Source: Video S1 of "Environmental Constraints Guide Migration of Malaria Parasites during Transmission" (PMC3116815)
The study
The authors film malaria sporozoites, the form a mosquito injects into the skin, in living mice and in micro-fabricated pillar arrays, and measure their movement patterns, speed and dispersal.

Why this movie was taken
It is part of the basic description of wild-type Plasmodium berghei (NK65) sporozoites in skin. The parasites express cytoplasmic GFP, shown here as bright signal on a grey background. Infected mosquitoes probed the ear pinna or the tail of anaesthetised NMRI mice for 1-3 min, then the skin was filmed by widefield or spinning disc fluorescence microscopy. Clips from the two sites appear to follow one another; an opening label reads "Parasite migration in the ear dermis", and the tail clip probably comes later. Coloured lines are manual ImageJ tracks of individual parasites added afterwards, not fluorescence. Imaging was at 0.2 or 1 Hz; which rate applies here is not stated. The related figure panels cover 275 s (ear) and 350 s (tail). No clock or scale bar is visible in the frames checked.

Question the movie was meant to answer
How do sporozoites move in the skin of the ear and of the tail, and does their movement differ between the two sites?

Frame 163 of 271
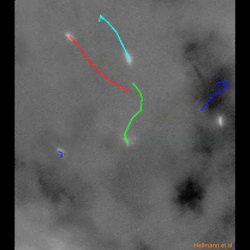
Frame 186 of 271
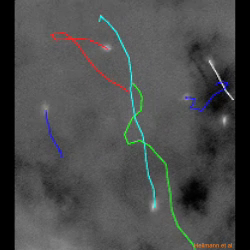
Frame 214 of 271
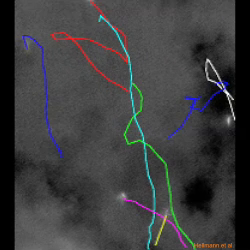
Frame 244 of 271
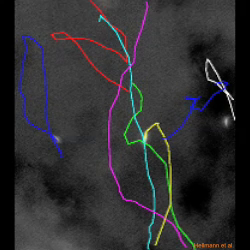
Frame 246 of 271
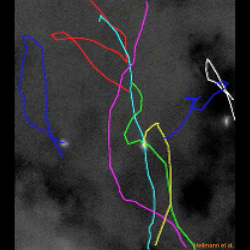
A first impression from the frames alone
Large loops turn mostly in one rotational sense, suggesting that intrinsic cell chirality survives in skin. In the tail, the hairpin (163-179) and later sharp turn (192-205) of one runner, the former creeper's wide loop (205-249), the loop over the dark patch (186-205) and the last mover's curl (231-251) all appear counterclockwise in the image. In the ear, the long-runner's loops (55-76), its later arc around the hazy patch (89-103) and the circuit around the compact spot (44-63) turn the same way. There are exceptions: in the tail the dark-patch parasite's small hook, the first bend of one of the two neighbours, the opening kink of the uppermost parasite and one late sharp turn; in the ear a late closed loop near the thick body, the shuttler's lower loop and the hair-side parasite's upper bend. Sporozoites gliding on flat surfaces are known to circle with a preferred handedness. Random tissue deflection alone would not favour one sense, so part of the path shape may come from the cell. This also offers a non-obstacle explanation for the smooth arc at the hazy patch. The sample is small and the directions were read by eye.

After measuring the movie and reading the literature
No left-turn preference shown in malaria parasite skin paths
The loops picked out by eye do turn counterclockwise, but counting all sustained turns of 13 tracked parasites gives 18 counterclockwise and 16 clockwise, so this movie gives no good evidence that built-in handedness shapes the parasite's path in skin.

A sporozoite gliding on a flat surface circles in a preferred direction, a trait linked to its asymmetric front end. The first reader proposed that this handedness persists in skin, because the large loops in this movie appeared to turn counterclockwise. The decisive tests, signed angles from many mice, 3D imaging and known camera orientation, cannot be run here. What can be tested is whether the turns in this movie are one-sided.

I rebuilt 13 of the drawn tracks from the order in which coloured pixels appear and gave every turn a sign. The loops the reader named are indeed counterclockwise: the red hairpin and sharp turn, the long blue loop, the white loop over the dark patch and the yellow curl in the tail; the red loops and the cyan circuit in the ear.

The general claim is not borne out. Sustained turns of at least 90 degrees number 18 counterclockwise and 16 clockwise; total left and right rotation is 4503 and 4319 degrees; seven tracks end net left and six net right. Tail and ear are each balanced. Two finer sampling scales agree. The right-hand blue tail parasite and the magenta ear parasite turn strongly clockwise. Some measures lean the reader's way: at the coarsest scale 15 to 10, or 20 to 12 for gentler turns, and large closed loops 7 to 3. None is significant. Selective attention to wide smooth loops is my inference for the first impression.

The sample is limited. Thirty-four independent events would reveal an 80% preference but not a 60% one, and turns within a track are not independent. A weak bias is not excluded.

In the pillar-array movie one parasite turned net counterclockwise, 1203 against 657 degrees, and one pillar circler probably did so too, though its motion is undersampled.

The source paper classifies movement by unsigned angle and does not discuss turning sense in skin. Its figure shows the same fields rotated by 90 degrees, not mirrored. Its single example of a circling parasite in the ear reads clockwise.

The question has been asked in print. In human skin, wild-type P. falciparum turned equally in both directions, and the authors stated that the preference seen in vitro was lost in tissue (PMC6748968). In Matrigel, P. berghei remained 75% counterclockwise (PMC3402405). The 13 tracks here are compatible with that loss. They do not support an intrinsic-chirality account of these paths, nor give a special reason to explain the arc at the hazy patch that way.

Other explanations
1. Weak intrinsic chirality surviving in skin (about 10-12%). For: the non-significant CCW lean of wide turns and large closed loops; strong CCW preference outside skin, 75% CCW / 9% CW in Matrigel (PMC3402405). Against: 18/16 overall, Fig. 1A ii opposite in sense, preference lost for wild type in human skin. The rough 95% interval for CCW turns is 36-70%, so a small bias is not excluded.
2. One field's tissue layout gives one sense, e.g. shared routes in the tail (about 2%). Untested; no overall bias to explain.
3. Mirrored or flipped images. The movie and Fig. 1A i/B i differ by a 90-degree rotation, not a reflection. Raw camera orientation is undocumented. A mirror could swap the sense but cannot create or remove a balance; it does limit comparing CCW here with CCW in other papers.
4. Tracking error. Sparse manual vertices make near-180-degree reversals ambiguous and could dilute a real bias in the raw counts; jitter of 1.5 px barely changes the closed-loop count.

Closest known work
NEAREST, PMC6748968 (opened, passages): P. falciparum in human skin, turn direction scored; wild type turned equally CW and CCW, and the authors state the in vitro preference was lost in 3D skin; irradiated parasites 65.2% CW. Same question and same answer; differs in species and host tissue. Left as new here: only a small, underpowered count for P. berghei in mouse skin that agrees with it. That paper calls the in vitro preference clockwise while PMC3402405 calls it CCW; differing viewing side may explain this (my inference).
PMC3402405 (opened): P. berghei in Matrigel 75% CCW, 9% CW; not skin.
PMC8033522 (opened): helical paths in gels; chiral cell architecture suggested to serve robust 2D motility; no skin handedness in the passages read.
PMC4594146 (opened): circling in mouse ear dermis rises with time, curvature higher near vessels; unsigned in the passages read.
PMC10205706 (opened): turning-angle distributions in skin; no chirality statement in the passages read.
Kudryashev 2012 (listed as PMC4116596; not opened).

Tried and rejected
Mirror flip between movie and figure (rejected: rotation only). Tail-only or ear-only bias (7/6 and 11/10 on raw vertices). Restriction to closed loops or by area (7/3 at best, p=0.34). Coarser 20 px scale (15/10 and 20/12, not significant, and absent at three finer scales). The pillar circler as a clean calibration (aliased; every second file frame was kept, and either direction implies an improbably high speed). A first analysis script failed with a syntax error.

